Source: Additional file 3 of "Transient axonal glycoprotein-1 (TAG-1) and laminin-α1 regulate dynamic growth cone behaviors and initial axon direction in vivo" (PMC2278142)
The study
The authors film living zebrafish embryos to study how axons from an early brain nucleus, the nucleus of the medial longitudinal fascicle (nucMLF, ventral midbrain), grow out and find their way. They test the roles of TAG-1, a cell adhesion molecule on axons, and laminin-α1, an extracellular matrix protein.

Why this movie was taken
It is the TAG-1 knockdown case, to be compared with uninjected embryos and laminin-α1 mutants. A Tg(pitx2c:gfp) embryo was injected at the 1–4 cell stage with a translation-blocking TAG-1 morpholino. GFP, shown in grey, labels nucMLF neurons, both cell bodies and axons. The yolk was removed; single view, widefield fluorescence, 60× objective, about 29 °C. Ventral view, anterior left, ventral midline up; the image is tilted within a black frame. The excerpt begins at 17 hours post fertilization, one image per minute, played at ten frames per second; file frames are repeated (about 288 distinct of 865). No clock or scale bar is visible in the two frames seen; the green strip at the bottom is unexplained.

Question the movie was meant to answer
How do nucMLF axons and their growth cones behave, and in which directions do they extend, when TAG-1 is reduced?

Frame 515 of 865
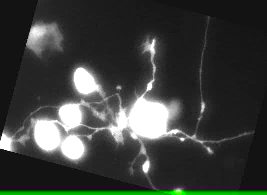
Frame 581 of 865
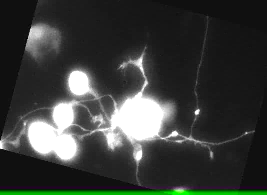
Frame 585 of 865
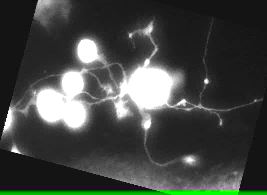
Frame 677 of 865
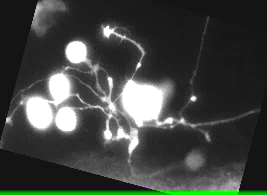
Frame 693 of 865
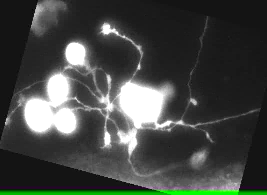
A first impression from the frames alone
The medial club may be a hairpin in one long axon rather than a process ending. Frames: the central neuron's link crosses the medial neuron's axon and curves down. From about frame 665 that arc meets the top of the club, and the club's stalk runs straight through the hub in line with the slim lateral process. The notes treat the club as a separate medial process. Inference: the whole path may be one central-neuron axon that runs medially, turns back sharply at the bulb and then grows laterally. A sharp turn on a straight, apparently taut stalk would need an anchor at the bulb, yet no labelled partner is visible there.

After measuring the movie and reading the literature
Bright bulb sits on a bent nerve fibre
In one zebrafish embryo with reduced TAG-1, a bright knob that looks like the end of a nerve process is probably a swelling on one bent axon that was left when a splitting growing tip lost one arm, although a second process climbing along it at first cannot be excluded.

The question was whether the bright club medial to the hub ends a process, or belongs to one axon that runs medially, turns and goes back laterally. This is one event in one embryo, and the deciding tests (single-cell label, depth, cutting) cannot be run here.

The history corrects the timing. The central neuron's process first ends in a broad growth cone. At frames 271-309 this becomes a Y: one arm medial, the other lateral to the hub. The medial arm thins to a bead, which draws back and is gone by about 541, leaving a loop. So the turn was there before 665 and was not made at the bulb. That the Y is one cell is inferred.

The bulb comes later. At about 611 the descending limb is swollen and continuous with the arc. The front of the swelling moves towards the soma until about 665 and condenses. The arc stands above background in every distinct frame measured.

The signal test is mixed and should be read both ways. Before 739 the limb below the bulb carries at least twice the arc's signal in 46 of 52 frames. This fits a swollen axon, but also another neuron's growth cone climbing the loop, and the early club does have a spur and bright tip. From 763 on, stalk and arc match (ratio 1.5 or less in 33 of 34 frames), as one fibre would, though the stalk is nearly lost at some point in 15 of 34 frames. I put one axon for arc, bulb and stalk at about 65%, the climbing growth cone at about 27%.

Two parts of the first reader's idea are weaker than written. The turn is not a hairpin: 89-111 degrees in 7 of 7 frames from 665 on. It lies mostly before the bulb in 7 of 9 frames, although the bend at the bulb grows to 40 degrees at 845-863. Second, continuation into the slim lateral process rests on alignment, and this test failed: 4 of 8 hub neurites have an equally aligned partner. The full path as one axon gets about 30%. Tension and an anchor are untested.

Swellings on continuous axons also occur in the laminin mutant movie S7 (1 of 5 movies); the split and kept bend were seen in none of five, from sampled frames.

Figure 4a of the source paper shows the arc, bulb and stalk unmarked; Figures 3, 5 and 6 and the text do not describe them. Growth cone bifurcation and axonal varicosities are known. What is left is a modest correction to how the club is read.

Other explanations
1. Growth cone of another neuron climbed the loop from the hub, stalled as the bulb and thinned. For: spur and bright tip at 645-657, front moves medially, limb at least twice the arc's signal in 46 of 52 frames before 739. Against: late stalk no brighter than the arc (33 of 34 frames at 1.5 or less), so the second process must be very thin. Also, the faint stalk (5 grey levels or less at one point in 15 of 34 frames) could mean a withdrawing process. About 27%.
2. Separate medial process overlapping the arc only in depth. For: widefield, no depth. Against: the loop's limb existed before the club; they stay joined through refocusing and stage shifts. About 8%.
3. Artefact. Against: many distinct frames, and visible in Figure 4a. Under 1%.
4. Taut hairpin on an unlabelled anchor (sub-case). For: straight stalk, and bend at the bulb rising to 40 deg at 845-863. Against: turn 89-111 deg in 7 of 7 frames; no force measure. Under 10%.

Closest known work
Nearest: PMC2278142 (opened, source): same movie; misdirected axons, some later converging, and rare branches after TAG-1 knockdown. Left as new: only this axon's unreported sequence (split, withdrawn arm, kept bend, swelling on it). PMC3549987 (opened, passages): growth cone bifurcation live in zebrafish motor axons; there the branches form part of the arbor, here one arm is lost. PMC9406316 (opened, passages): central axon varicosities from local mechanics and enlarged branch points; cultured or adult axons. PMC5478281 (abstract only): tension and zippering in culture. PMC5561127 (abstract only): zebrafish axons extended by outside forces.

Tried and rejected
Alignment as evidence for one axon through the hub: rejected, 4 of 8 hub neurites align within 9 deg too. Automatic path tracing after 813 took another axon. Half-height bulb size before about 697 merged with neighbours. Focus could not separate arc and bulb: both blur together at 685-689. Background displacements that hit other neurites were dropped from the null. Searches for retrograde swellings, tension at bends and branch withdrawal gave no direct match.

